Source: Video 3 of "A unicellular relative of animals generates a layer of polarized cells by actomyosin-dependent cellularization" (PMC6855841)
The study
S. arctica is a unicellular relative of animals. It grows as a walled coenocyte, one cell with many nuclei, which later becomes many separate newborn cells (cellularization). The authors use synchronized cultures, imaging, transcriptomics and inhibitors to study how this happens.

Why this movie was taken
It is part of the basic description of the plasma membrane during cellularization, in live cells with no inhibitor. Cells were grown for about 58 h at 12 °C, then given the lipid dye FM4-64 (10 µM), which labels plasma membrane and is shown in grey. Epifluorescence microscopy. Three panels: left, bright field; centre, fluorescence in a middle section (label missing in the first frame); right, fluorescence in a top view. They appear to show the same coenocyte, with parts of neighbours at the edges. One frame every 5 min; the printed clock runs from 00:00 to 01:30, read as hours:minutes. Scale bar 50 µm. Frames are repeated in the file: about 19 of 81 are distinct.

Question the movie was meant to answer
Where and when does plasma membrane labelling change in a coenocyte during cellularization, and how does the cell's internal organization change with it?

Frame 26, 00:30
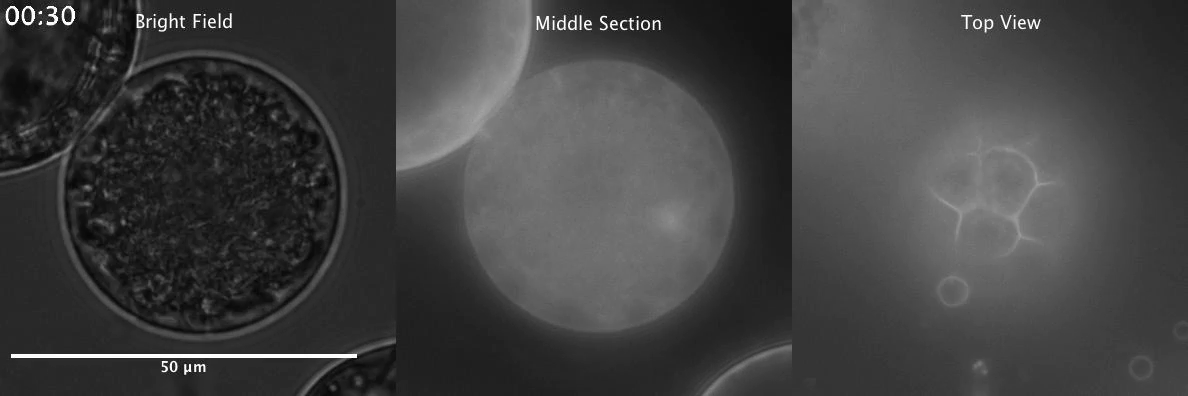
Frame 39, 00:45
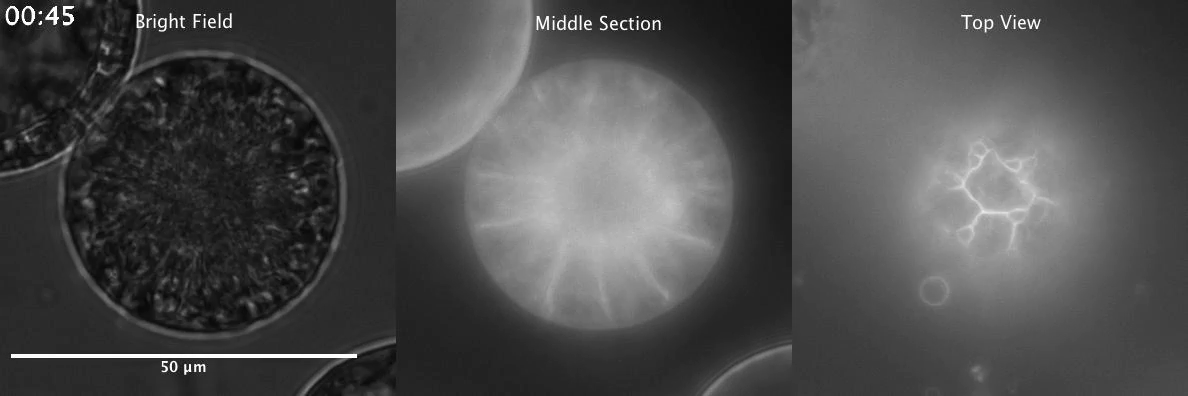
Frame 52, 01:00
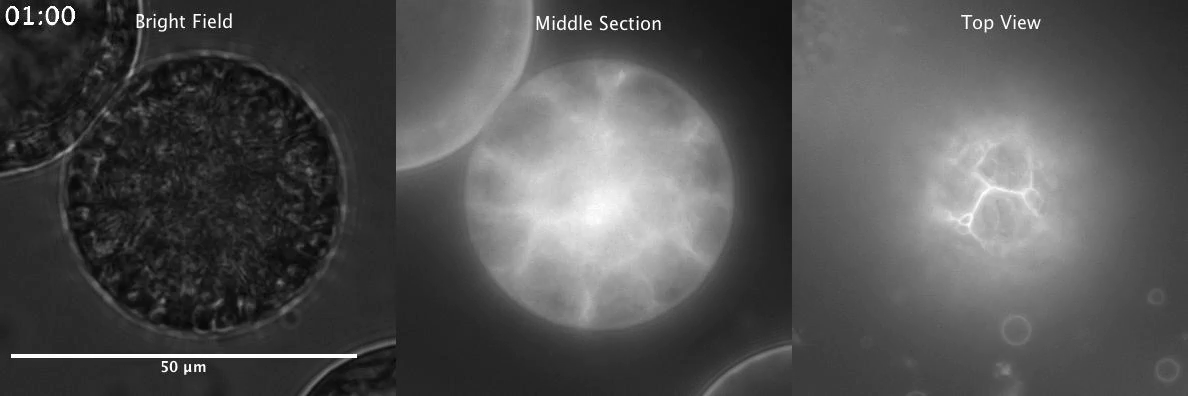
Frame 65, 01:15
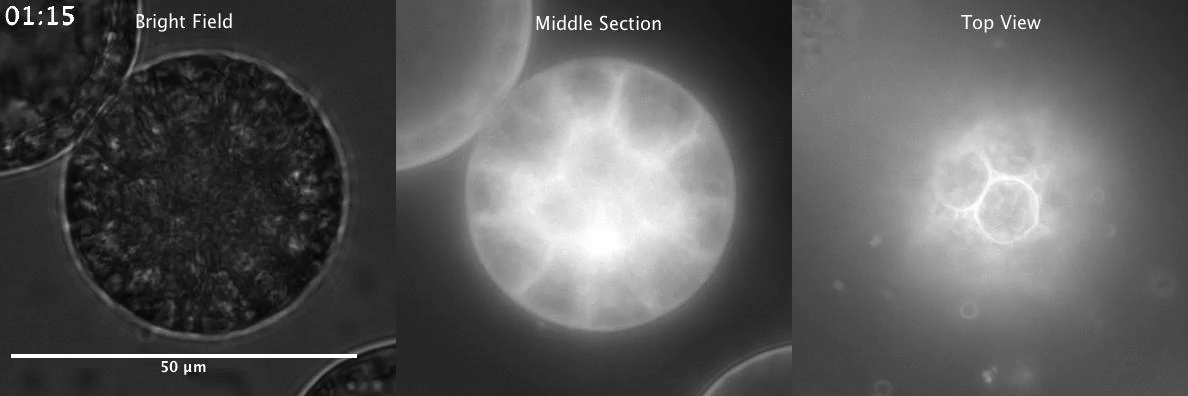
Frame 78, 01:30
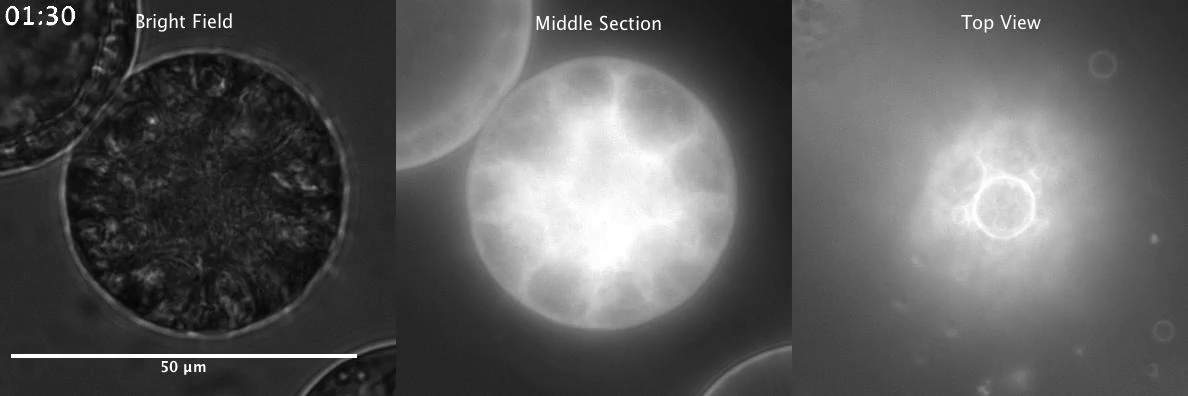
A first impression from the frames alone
One unit drops out of the surface view within 5 min while its two neighbours stay in place. Seen: at 01:05 three units share a three-way junction. By 01:10 the lower unit is a closed ring and the left unit is still outlined, both almost where they were, but the third (upper) unit has lost its outline and does not return. A uniform focus shift should affect all three similarly. Inner dye-poor domains become visible in the middle section at about the same time (from 01:05). Inference: single cells may sink out of the surface layer during rounding, so Flip could include cell-by-cell internalization or neighbour exchange as well as detachment in place. Tilt of the curved cap, or the unit slipping sideways, could produce the same view.

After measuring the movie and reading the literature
The "lost" cell blurs, it does not vanish
In one filmed S. arctica coenocyte, a newborn cell that seemed to drop out of the surface stays traceable as a fainter outline slightly further from the top, where the curved surface probably falls out of focus.

The test that would decide this, following the cell in depth, cannot be run on this movie. What follows concerns one unit of three in one coenocyte.

At the end of cellularization an S. arctica coenocyte turns from a layer of wedge-shaped cells into rounded newborn cells, at an event called Flip. Three units meet near the top pole at 01:05. The first reader saw the upper one lose its outline by 01:10 and suggested that single cells may sink out of the surface.

Seen: the upper unit does become much fainter while the lower becomes a crisp ring. But it is not gone. On membrane not shared with the other two units, its contrast falls from 0.072 to 0.037-0.047, above every comparison position in the same coenocyte (maximum 0.029) in 5 of 5 later images; its interior is also darker than all of them. The same tracer recovers the obvious lower ring completely. In the reader's favour, the upper contour is now incomplete (coverage 0.63-0.80). Against an abrupt loss, its contrast was already falling from 0.093 at frame 49.

The units also shift: the lower slides toward the pole (4.0 to 2.8 µm), the upper away (5.1 to 6-7 µm), while the coenocyte holds still. In 6 of 6 images from frame 56, contrast ranks by distance from the pole, and detail drops in all three regions at the same step. Inferred: sideways slip on a curved cap plus some general blur, about 65%. The sag is calculated, not measured, and may be too small to explain the whole difference between upper and left. A small inward step remains possible, about 20%. Radial sinking alone should bring the image nearer the pole, and the inner domains cited as support are already visible at 01:05.

Whether other cells leave the surface at Flip is untested. Spoke counts in two coenocytes fall but overlap or recover, top-view counts barely fall, and one fixed post-flip cell has interior nuclei. No other opened movie could test single-cell dropout.

The source paper reports rounding, detachment and reorganisation, and Figure 2A prints this change without comment. The nearest later paper opened, PMC13710129, defines Flip as rapid detachment. Neither describes single-cell dropout in the passages read. What is new here is only the check that the unit persists. The finding as stated is probably optical and scores low.

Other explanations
1. The upper cell moves inward out of the surface layer. About 20%. FOR: it loses contrast while lower gains and left holds; outline incomplete; post-flip nuclei lie in the interior in one fixed cell of Figure 2B. AGAINST: traceable at a similar place in 5 of 5 later images with cell-like area 55-69 µm2 (71 before); its image moves away from the pole; inner dye-poor domains are already visible at 01:05, before the main fall (by eye), so they are not this cell arriving. A small inward step is not excluded.
2. Uniform refocus alone. About 8%. FOR: all three areas lose detail. AGAINST: lower free outline rises 0.084 to 0.096 while upper falls 0.072 to 0.047.
3. Fusion with a neighbour or loss of membrane label. About 4%. AGAINST: shared borders are still drawn and the interior stays dark.
4. Saturation, haze or compression alone. About 3%. FOR: top-view maxima reach 255 at several late images. AGAINST: background-normalised images still differ between units. Haze does make the unit look lost by eye.

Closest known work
PMC6855841 (source, opened; passages and figures): nearest result. Same coenocyte, same rounding, and Figure 2A V-VI prints the same change. Left as new: only the measurement that the upper unit persists as a weaker outline and shifts from the pole; no new biology.
PMC13710129 (opened, passages read): same species and dye; Flip is rapid detachment of the closed epithelial-like layer, and the point where 'the coenocyte reorganizes'. Differs: measures furrows, timing and released-cell area, not which cells stay at the surface, in the passages read.
PMC6013282 (not opened, search abstract only): nuclear cycles and coenocyte size.

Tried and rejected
Blur matching: fixed boxes include sharp shared borders and Gaussian blur is not calibrated defocus. Within it, upper fell less (0.126 to 0.098) than lower (0.166 to 0.110) or left (0.158 to 0.106), so it does not show selective loss, and it does not prove defocus either. First tracing: comparison positions lay outside the coenocyte and shared borders were counted; replaced by a check. Watershed and spoke counts depend on settings. Video 7 DMSO: rounded peripheral units stay in a ring from 07:40 to 09:30; appears post-Flip already and cannot test dropout. Drifting rings outside the coenocyte were not used as focus references.

